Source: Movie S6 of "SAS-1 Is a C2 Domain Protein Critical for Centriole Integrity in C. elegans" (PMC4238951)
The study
The authors examine sas-1, a locus found in a screen for parental-effect embryonic lethal mutations, by filming early embryos. Sperm bring the centrioles into the egg, and new centrioles are then built with components supplied by the mother, so the authors cross mutant and control animals to separate the father's contribution from the mother's.

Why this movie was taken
It tests the maternal contribution. An oocyte from a sas-1(t1476) mutant hermaphrodite was fertilized by control sperm (fog-2(q71) strain, which serves as a control). One embryo, about 50 µm long, is filmed in a single panel by differential interference contrast (DIC) microscopy, in grey, with no fluorescent marker. Recording starts at pronuclear migration and covers the first few cell cycles. Frames are 5 s apart; the printed clock (h:mm:ss, followed by frame number) runs from 0:00:00 to 0:49:50. The temperature for this embryo and a scale bar are not given.

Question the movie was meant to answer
When the mother lacks normal sas-1 function but the sperm is normal, how do spindle assembly and cell division proceed in the early embryo?

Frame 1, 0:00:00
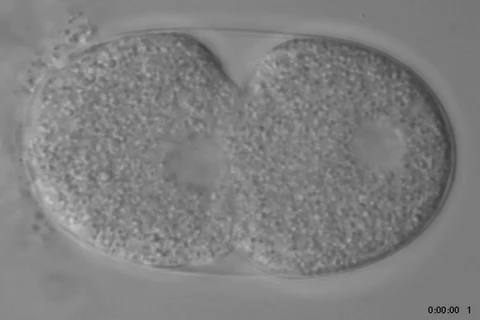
This is a one-cell *C. elegans* embryo preparing for its first mitosis. The oocyte supplies nearly all the cytoplasm and one pronucleus; the sperm supplies the other pronucleus and a pair of centrioles. Normally, these centrioles separate, recruit maternal pericentriolar material and become two centrosomes, whose microtubules draw the pronuclei together and form a bipolar spindle. Each also templates a new centriole from maternal components, so every later cell inherits a pair. Here the centrioles come from control sperm, while the components for building new ones come from a sas-1 mutant mother. The paternal pair could therefore suffice for the first spindle, and a failure to make or keep new centrioles should show up in later divisions.

At this point the embryo is in pronuclear migration. Yolk granules, excluded from nuclei, outline two smooth pronuclei: one near mid-embryo, probably the oocyte's on its way, and one close to the opposite end, probably the sperm's, which would make that end posterior. The deep constriction is the pseudocleavage furrow, a transient actomyosin ingression that accompanies polarization; with two separate pronuclei and no spindle, it is not cytokinesis. Cortical contractility thus appears active. Centrioles are too small to resolve in DIC, so their state must be inferred from the spindles that follow.

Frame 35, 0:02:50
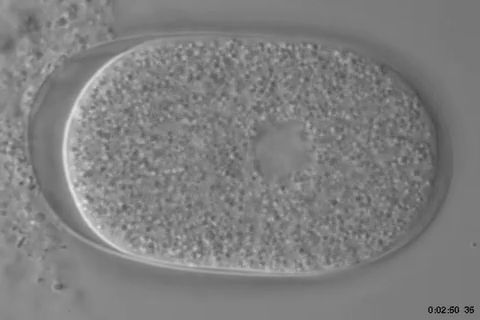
The sperm-derived centrosomes are probably working as microtubule organizers despite the mutant maternal cytoplasm. The oocyte pronucleus crosses the constricted waist and reaches its partner within about a minute, covering roughly 10 µm, while the sperm pronucleus moves a shorter way inward. In other embryos, dynein on the oocyte pronucleus walks along microtubules from the paternal asters to make this fast run. The unequal travel supports the earlier assignment of posterior to the sperm's end.

After meeting in the posterior half, the pair shifts toward the cell centre. This is centration, normally driven by dynein pulling on astral microtubules. Only one nucleus is now clear; the partner probably lies out of focus or overlaps it, so fusion cannot be inferred.

Meanwhile the pseudocleavage furrow relaxes without dividing the cell, and the cortex smooths, confirming that the furrow was transient. The rounded anterior membrane has drawn away from the eggshell, consistent with the embryo changing shape as contractility subsides. No spindle is visible yet.

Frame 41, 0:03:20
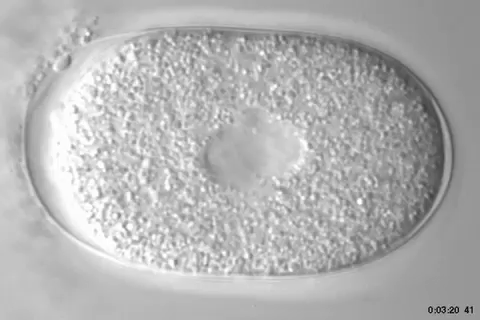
The two pronuclei are now a paired complex near the cell centre, and the sperm-derived centrosomes are probably organizing its surroundings. A shift of focus between 0:02:55 and 0:03:00 reveals the partner: the pronuclei lie together along the long axis as one elongated granule-free area, about 11 µm long, supporting the earlier suspicion that one was out of focus. From then on the complex barely moves, so centration is either nearly complete or slow over these 20 s.

Yolk granules are also thinned beside the junction, most clearly as a small patch on one flank and more faintly on the other. Centrosomes and their dense microtubules normally exclude yolk here, so the pair may sit across the long axis, before the rotation that aligns the future spindle. DIC cannot show whether each contains intact centrioles.

The anterior gap narrows with the same refocus, so its earlier width was partly a focal-plane effect, not simply membrane retraction.

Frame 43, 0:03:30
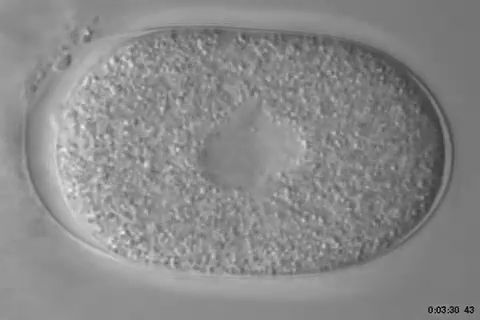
The sperm-derived centrosomes now show themselves more clearly as a pair on opposite flanks of the joined pronuclei. The yolk-free area has gained a sharp point on one flank and a smaller one on the other, both at the pronuclear junction, turning an oval into a diamond. Dense microtubules around each centrosome probably keep granules out of these points, and faint granule rows fanning from the weaker one fit an aster. This strengthens the earlier inference that the centrosome axis lies across the cell, so rotation onto the long axis has still to come.

The points sharpen within 5 s while focus and brightness also change, so they were probably brought into view rather than newly built. The pronuclear complex itself hardly moves, and no spindle is visible. Two organizing centres would mean that the control centrioles can recruit pericentriolar material from mutant cytoplasm; whether new centrioles are forming beside them remains invisible.

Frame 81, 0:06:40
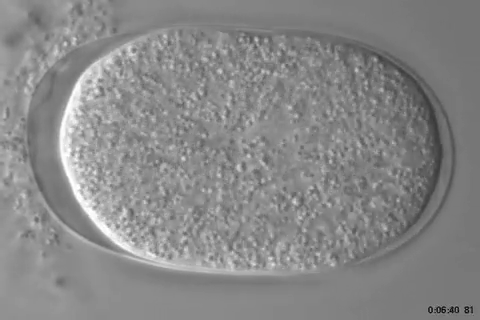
The control centrioles' two asters probably drive the rotation predicted earlier and then begin spindle assembly in mutant maternal cytoplasm. One yolk-free point swings anteriorly and the other posteriorly, turning the axis from nearly transverse at 3:30 to about 45° by 4:35 and within roughly 25° of the long axis by 5:35. In other embryos, dynein pulling on astral microtubules produces this turn.

The pronuclei's clear area collapses mainly between 4:35 and 5:35, from a broad parallelogram to a narrow, pointed band. This fits nuclear envelope breakdown, with nucleoplasm mixing into the cytoplasm as microtubules capture chromosomes. The two-pointed band suggests a bipolar spindle, supporting the idea that paternal centrioles suffice here, though chromosomes and centrioles remain unseen.

By 6:40 granules cover most of the former clear area, leaving only faint gaps and radiating rows. The sharper anterior membrane suggests a focus change, so the spindle may be out of plane rather than lost. No cleavage furrow has formed.

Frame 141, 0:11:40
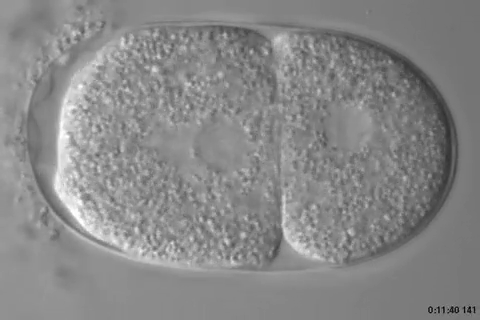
The control centrioles complete a bipolar first division in mutant maternal cytoplasm. By 7:30 two yolk-free poles lie about 19 µm apart, one deep in each half, so the spindle was indeed hidden at 6:40 rather than lost. The cleavage furrow cuts in mainly from one side, probably from uneven actomyosin contraction, and separates the daughters by about 9:10. The posterior clear zone becomes a band across the cell axis, as cortical pulling normally flattens and disperses that centrosome.

The daughters are a larger anterior AB and a smaller P1 at the sperm's end, confirming the polarity assignment. Each then shows a single round nucleus, visible from 10:00 and clear by 11:40, which argues for successful chromosome segregation. AB's nucleus moves from the new boundary toward a clear zone on its anterior side, probably its centrosome region.

Each daughter should have inherited one paternal centriole. Whether it has a maternally built partner will be tested by the next spindles; one-sided clearing could simply precede centrosome separation.

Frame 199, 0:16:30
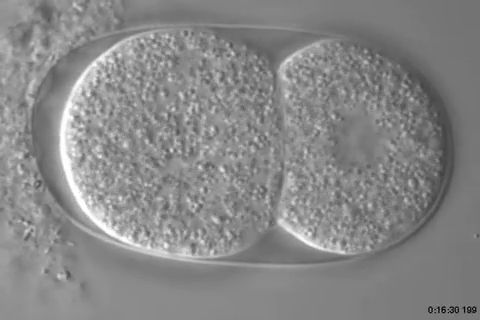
AB and P1 move from interphase toward mitosis and round up, so their boundary bows posteriorly. Between 11:40 and 14:05 both nuclei swell (AB's from about 6 to 8 µm), fitting interphase import and DNA replication, while AB's one-sided clearing fades as its nucleus settles near the cell centre. AB's nucleus then disappears among yolk granules between about 14:20 and 14:55, and P1's stays round but shrinks and blurs until 16:30. Envelope breakdown is a tempting reading, but P1's outline also narrows, from about 26 to 24 µm, so the focal plane is probably drifting off the nuclei. In the wild-type embryo filmed for the same study, AB's nucleus instead contracts gradually to a small clear patch. Neither cell's entry into mitosis can therefore be dated here. In normal embryos AB leads P1 by about two minutes, because polarity proteins give AB more mitotic activators and P1 a slower entry.

AB is the first test of maternally built centrioles. At 16:30 granules radiate from one small clear spot, probably an aster; a fainter clearing across the cell could be its partner on the usual transverse spindle. Bipolarity therefore remains unresolved, as a second pole could lie out of focus.

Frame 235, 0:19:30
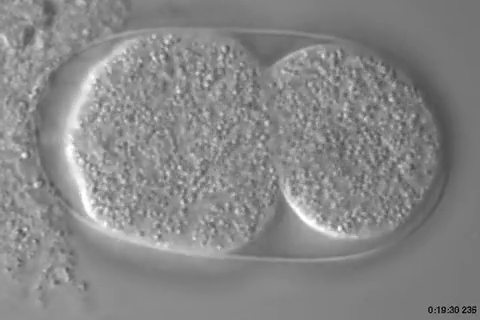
AB is probably in mitosis, but only one microtubule-organizing centre lies clearly in view, so its spindle cannot yet be called monopolar or bipolar. A yolk-free patch in mid-cell, toward one flank, sharpens by 17:00 and widens to about 5 µm by 18:30-19:00 while granules radiate around it, as expected for a growing aster. A lone pole would mean that AB's paternal centriole lacks a functional maternally built partner. However, AB in the wild-type embryo of the same study also shows a single round patch with radiating granules shortly before it divides, and the faint clearings on the opposite side here could belong to a tilted second pole.

P1's nuclear area leaves the view by 17:30, but P1's outline contracts to about 21 µm over the same minutes, so the plane has probably drifted toward the cell's surface and breakdown cannot be inferred. No poles can be made out in it.

Between 19:00 and 19:30 AB's anterior cortex flattens and becomes angular, while P1 rounds and peels away from AB on one flank. The drifting plane accounts for part of this; rising actomyosin contractility as AB nears division is possible. AB has no deep furrow yet, and the loss of its aster from view coincides with the focus change.

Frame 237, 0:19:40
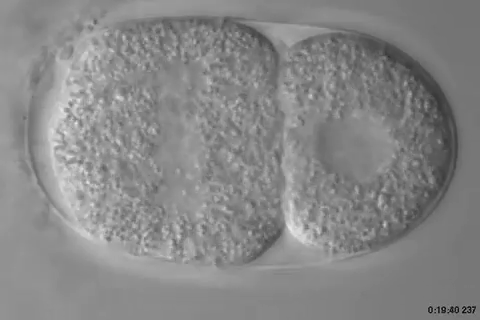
AB probably carries a bipolar spindle across the cell, which would mean its inherited paternal centriole gained a working partner in sas-1 mutant cytoplasm. The focal plane jumps deeper between 19:30 and 19:35, and a yolk-free band about 17 µm long and 5-6 µm wide now runs nearly from flank to flank, with cleared cytoplasm at both ends. A single aster would be expected to leave a rounder clearing. The band fits a transverse spindle, AB's normal orientation, perhaps around metaphase or anaphase; chromosomes are not resolved, and no furrow is visible.

P1 has a smooth clear area about 9 µm across, most simply a nucleus before or around envelope breakdown, with a small clearing toward AB that may be a centrosome. Its nucleus was therefore hidden rather than lost in the earlier off-centre planes, and AB is ahead of P1, as in normal embryos.

The new partner centriole's stability remains untested; the next divisions should reveal it.

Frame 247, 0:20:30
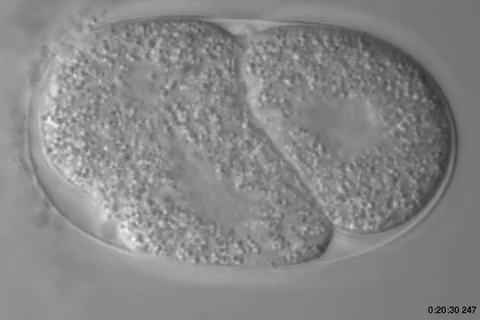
AB is going through anaphase on a bipolar spindle, which strengthens the case that its paternal centriole acquired a working partner in mutant cytoplasm. Its yolk-free band tilts steadily from transverse to about 35° off it, and granules fill the middle, leaving two clear zones about 18 µm apart that are probably separating poles. By 20:30 AB's anterior surface indents where the spindle midplane meets the cortex, so a cleavage furrow is probably starting.

AB and P1 tilt together: one end of their boundary slides about 5 µm posteriorly and the other about 4 µm anteriorly. In normal embryos, the elongating AB spindle skews within the tight eggshell, and the daughter pushed posteriorly becomes ABp, marking the dorsal side. Here that axis-setting step appears intact.

P1's nucleus shifts away from the future ABp. It loses its crisp round outline and gains a clear extension toward AB, consistent with envelope breakdown beginning beside a centrosome; a second pole is not evident.

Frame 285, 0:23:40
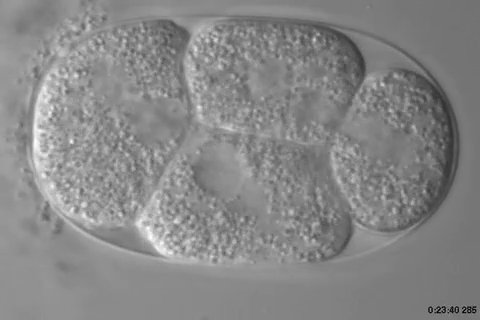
AB and P1 both complete bipolar divisions, giving four cells, so both paternal centrioles probably gained working partners in mutant cytoplasm. AB's furrow deepens from the anterior side by 21:00, and a partition separates ABa from ABp by about 22:05.

P1's second pole, not evident earlier, is now supported: its clear area becomes an oblique band that lengthens from about 11 to 18 µm between 21:00 and 22:35, as expected in anaphase. A furrow notches P1 by 23:10, and EMS and P2 are separate by 23:40, preserving the lag of roughly two minutes behind AB.

ABp lies opposite EMS, between ABa and P2, the normal diamond arrangement. Its round nucleus re-forms near the boundary with ABa; a clear tail behind it probably marks its centrosome. Nuclei in EMS and P2 are not yet distinct.

Two of these four cells should hold a control centriole; the other two must rely on centrioles built in mutant cytoplasm, whose stability the next spindles will test.

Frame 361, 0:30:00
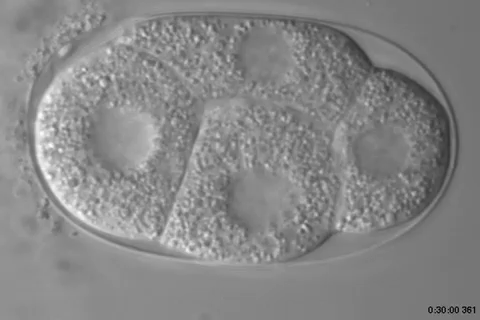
All four cells are in interphase, and each builds one large, round nucleus, which argues that both preceding spindles segregated chromosomes adequately. Nuclei become clear in EMS and P2 by about 26:50. By 30:00 those in ABa and ABp are about 8 µm across, against roughly 6-6.5 µm in EMS and P2, consistent with the AB cells being larger and ahead in the cycle.

ABa's nucleus moves from the new boundary toward the cell centre, mostly before 26:50. ABp's travels about 6 µm into the area of its former clear tail, supporting the idea that a centrosome lay there and drew the nucleus by microtubules. That suggests an active centrosome in ABp, but not that it holds a stable centriole.

The cells also tighten their packing: EMS extends anteriorly beside ABa along the eggshell, and ABp and P2 come into broader contact, probably through adhesion and cortical relaxation. No spindle is evident, so the test of mutant-built centrioles is still pending.

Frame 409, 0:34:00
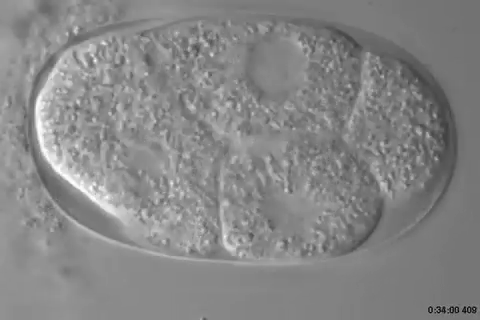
The four cells approach the next mitosis in the order of a normal embryo: ABa and ABp together, EMS and P2 later. The nuclei of ABa and ABp become angular by about 31:00, then shrink to small clear patches with granules radiating around them by 32:40-33:20, as expected for envelope breakdown and mixing with cytoplasm. EMS's nucleus is still round and crisp at 34:00, about 7 µm across, so its envelope is probably intact. P2's nucleus fades in some planes but is sharp again at 33:40, so it also looks intact. In the wild-type embryo of the same study the AB pair likewise condense together while EMS and P2 keep round nuclei, so timing gives no sign yet that the centrosomes are unequal.

ABa and ABp each retain one patch without an evident opposite pole. Monopolar spindles are possible, and one of these two cells should depend on a centriole built in mutant cytoplasm. A single patch is weak evidence, however: both cells normally set their spindles left-right, through the depth of this side view, and the wild-type embryo shows the same single patches. By 34:00 ABa's dorsal surface is drawing away from the eggshell, probably as its cortex contracts toward division.

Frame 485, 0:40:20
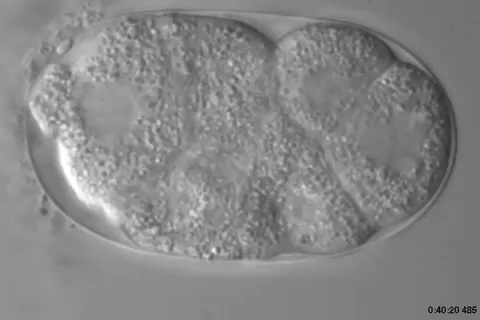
ABa and EMS each divide in two, so bipolar spindles still form in most of the embryo, while ABp's outcome is hidden. ABa furrows first. Its dorsal flank is indented by 34:30 and deeply notched by 35:05, with granules streaming between the halves. A round nucleus is clear in the anterior daughter by 38:15 and a smaller clear one in the dorsal daughter by 39:15, favouring a bipolar spindle. ABp's clearing rounds into a single nucleus by 38:15 without a visible furrow. A failed, monopolar mitosis could do this, but ABp normally divides left-right with one daughter behind the other, and in the wild-type embryo of the same study ABp also shows one nucleus and no furrow in this view.

EMS follows ABa by about two and a half minutes, as expected for its lineage. Its clear area elongates along the anterior-posterior axis to roughly 11 µm by 36:05-36:30, and from about 37:00 a furrow cuts in from the ventral side, separating MS from a rounded posterior E beside P2. Clearing appears first in MS next to the furrow and in E by 40:20. Such a spindle needs two working centrosomes, and at least one of EMS's centrioles was built in mutant cytoplasm. Its orientation also suggests that signalling from P2 is intact.

P2 is undivided. Its nucleus is crisp at 36:05 and enlarged, with a less regular margin, at 40:20, perhaps near mitotic entry.

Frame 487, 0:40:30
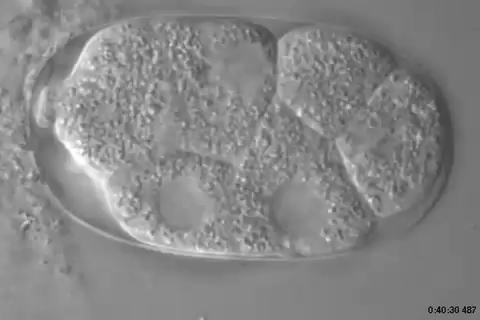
Most cells are already back in interphase, and another focal plane, reached through one blurred frame, now shows nuclei missed at 40:20. Ten seconds is too short for them to have formed. The two cells along the dorsal side, ABa's dorsal daughter and the visible ABp cell, each hold one smooth, round nucleus about 6.5 µm across, so the small clearings seen earlier probably grazed or missed them. MS also has a nucleus-sized clear area, near its boundary with E, which showed one at 40:20. Two-way segregation in EMS, and thus a bipolar spindle, is now more likely, though chromosome counts remain unknown.

ABp's nucleus is about the size of its ABa-derived neighbour's, which is what a completed division would leave. This is weak evidence, because a sister of this cell would lie out of the plane and DIC cannot report DNA content.

P2's large clear area is out of this plane, and no furrow crosses the cell, so its division remains unresolved.

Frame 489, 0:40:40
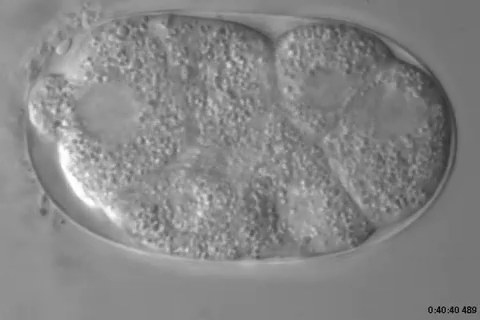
Nothing new can be said to have happened in these 10 s. The focal plane shifted again within 5 s and shows nuclei at another depth, while the dorsal pair blurs. ABa's anterior daughter holds a large, round nucleus about 8 µm across, and E one nearer 6 µm. With the clear area in MS at 40:30, this further supports two-way segregation in EMS. The size difference could reflect cell size, how each nucleus is cut, or unequal DNA content.

P2 still shows no furrow, and its clear area is now a broad oval, at least 8 µm long, which looks more like an intact nucleus than a spindle. In the wild-type embryo of the same study P2 furrowed about two and a half minutes after EMS; here more than three and a half have passed since EMS's furrow began, so P2 is starting to look late, by a margin still too small to count.

Across the recent planes, six nucleus-sized areas are accounted for: two from ABa, one in ABp's territory, and those of MS, E and P2. A normal embryo has seven cells at this point, so ABp's second daughter is either hidden at another depth or missing.

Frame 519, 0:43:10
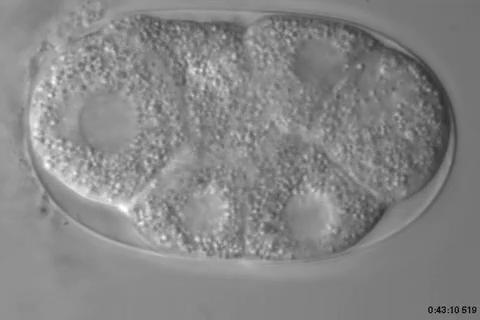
P2 has probably entered mitosis but is not dividing. Its clear area loses its regular margin from about 41:05, and by 41:50-42:05 granules stand in rows beside it, as expected when the envelope breaks down around an active microtubule centre. By 43:10 only faint patches remain among yolk granules in this plane. No second pole or furrow is visible. In the wild-type embryo of the same study P2 furrowed about 17 min after P1 did, and within roughly two minutes of its nucleus turning ragged; here about 20 min have passed since P1's furrow, so P2 is now overdue. A monopolar spindle is possible, but the shifting planes could hide a tilted bipolar one.

The dorsal pair resolves into two similar cells with a straight boundary between them and one round nucleus each, about 5.5 and 6 µm across. They descend from ABa and ABp and lie opposite MS and E, the rear one against P2.

The anterior cell loses its front lobe by about 42:00 and rounds out against the eggshell, probably as cortical contraction relaxes. Its interphase nucleus sharpens beside an anterior yolk-free patch, probably a centrosome region; whether this contains a stable centriole remains hidden.

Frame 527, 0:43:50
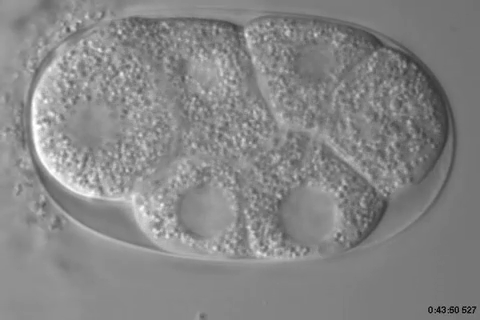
No cell clearly changes its mitotic state in these 40 s. The anterior cell, probably ABa's anterior daughter, seems to lose its nucleus: the smooth rim goes, and the nucleus merges with the yolk-free patch in front of it into one ragged clearing about 10 µm long by 43:25, which shrinks to about 7 µm by 43:50. This resembles envelope breakdown, but the change starts with a focus shift at 43:15 that also widens the gap beside the eggshell and enlarges the dorsal nuclei, so the plane more probably now grazes the nucleus and the centrosome region beside it. Granules line up in short rows around the clearing, suggesting astral microtubules from an active centrosome.

P2's clear area returns with the same shift, ragged and about 8 µm across, and is then covered by granules as the plane moves off it. Its ragged margin still fits mitosis, but no poles or furrow appear.

The two dorsal cells and E keep their nuclei, which for E fits its later division. The dorsal nuclei look larger, about 6.5-7 µm, mostly because the new plane cuts them more centrally.

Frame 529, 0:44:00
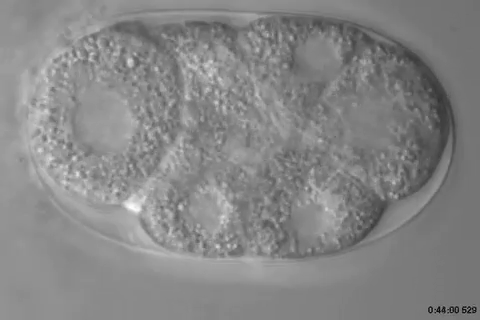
The anterior cell, probably ABa's anterior daughter, has most likely not yet broken down its nuclear envelope. The focal plane jumps by 43:55, and the new depth shows a broad granule-free area about 7 by 8.5 µm with a mostly smooth margin, as an intact nucleus would give; no nucleus re-forms in 5 s, so it was present but missed in the preceding plane.

P2 differs: its clear area, nearly hidden at 43:50, is about 8 µm across but ragged, with no rim and granules jutting into its edge. This still fits mitosis after envelope breakdown, and shows that the clearing had only left the plane. No two poles or furrow are resolved, so P2 could hold a tilted bipolar or a monopolar spindle.

E keeps a round nucleus about 6 µm across. The dorsal nuclei are merely cut off-centre.

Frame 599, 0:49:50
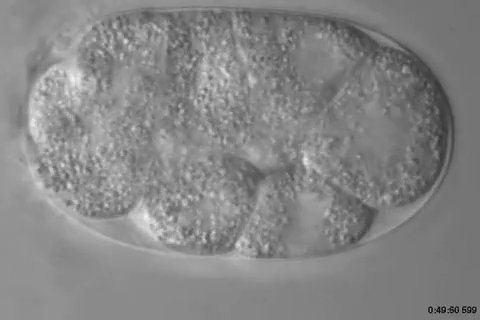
The movie ends with a mixed outcome: the anterior cell, probably ABa's anterior daughter, divides on a bipolar spindle, while P2 has still not cleaved almost 27 minutes after P1's furrow, against about 17 in the wild-type embryo of the same study. The anterior cell's nucleus stays round until about 45:55. By 46:55 its clear area has elongated, by 47:55 granules separate two clear zones, and these move from about 9 to 11 µm apart before a deep furrow enters from the anterior flank. It therefore has two functional centrosomes, about 15 minutes after ABa's furrow.

P2 instead keeps a broad ragged area, about 9 µm across, with granules radiating around it at 47:55. The clearing sits in different parts of the cell in different planes, but no lasting pair of poles or furrow appears in the more than eight minutes since it became ragged. A monopolar spindle from a failed or unstable maternally built centriole is the likeliest reading, though a tilted bipolar one remains possible.

The dorsal nuclei, from ABa and ABp, lose their outlines from about 47:55 and the cells round apart, probably entering mitosis; the rear one's clearing becomes a band, which favours a bipolar spindle without proving it. E keeps a single nucleus, blurred at the end; MS's is not distinct.

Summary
Paternal centrioles recruit maternal material to form centrosomes, whose microtubules unite the pronuclei and build spindles; each centriole also templates a new one from maternal components. Here control centrioles worked in sas-1 mutant cytoplasm. The pronuclei met by about 1:00, and their complex turned toward the long axis between 3:30 and 5:35. A bipolar spindle was evident at 7:30, and the zygote divided unequally into AB and P1 by 9:10. AB and then P1 each formed two-ended, elongating spindle areas (19:35-22:35) and divided, giving four cells by 23:40, each with a nucleus by 30:00. ABa and ABp entered the next mitosis together around 31:00-33:20. ABa furrowed by 34:30-35:05; ABp re-formed one visible nucleus, its probable sister being out of plane. EMS followed, furrowing from about 37:00 into MS and E. P2 entered mitosis around 41:00-42:00 but had not cleaved at 49:50, whereas the anterior cell, probably ABa's daughter, was furrowing.

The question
The movie answers it partly. The first division was bipolar (7:30-9:10), and so most probably were both second divisions (19:35-23:40). Normal sperm centrioles therefore suffice initially, and new partners form in mutant cytoplasm and work at least once. Afterwards the result is mixed. ABa and EMS divided in two (34:30-40:40), and the anterior cell separated two clear zones and furrowed (47:20-49:50). P2 instead kept one broad, ragged clearing with radiating granules, suggesting a monopolar spindle, as expected if a centriole failed to form or persist. In later work on eggs lacking SAS-1 fertilized by normal sperm, new centrioles assembled and both two-cell spindles were bipolar, but the new centrioles often vanished [PMC12599939]. DIC shows neither centrioles nor chromosomes, focus shifts hide poles, ABp's division is unresolved, and one embryo gives no failure rate.

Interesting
1. P2 remained undivided almost 27 minutes after P1's furrow, against about 17 in the study's wild-type embryo, and stayed ragged for more than eight. A monopolar spindle could prolong mitosis through the spindle checkpoint, which is stronger in germline than somatic cells of early embryos [PMC13104992]. Confidence is moderate. Tubulin and histone imaging, with and without checkpoint depletion, would test this.

2. Until P2, the cell-cycle clock matched the wild-type embryo closely: AB furrowed about 13 minutes after the zygote in both, P1 about 16, and EMS about 14 minutes after P1, against 14.5. The P2 delay is therefore probably local to that cell rather than a slow embryo. Confidence is moderate, as temperatures are unknown. Marked paternal centrioles, filmed with a tubulin reporter, would show whether P2 held a paternal or a mutant-built centriole.

3. Early polarity, unequal division, AB spindle skewing (19:40-20:30) and EMS's anterior-posterior division looked normal. Patterning may therefore tolerate maternal sas-1 loss while centrosomes remain functional. Confidence is fairly high for this embryo. PAR-2 and P-granule reporters in many embryos, compared with controls, would test it, including whether fates stay normal after later spindle failures.

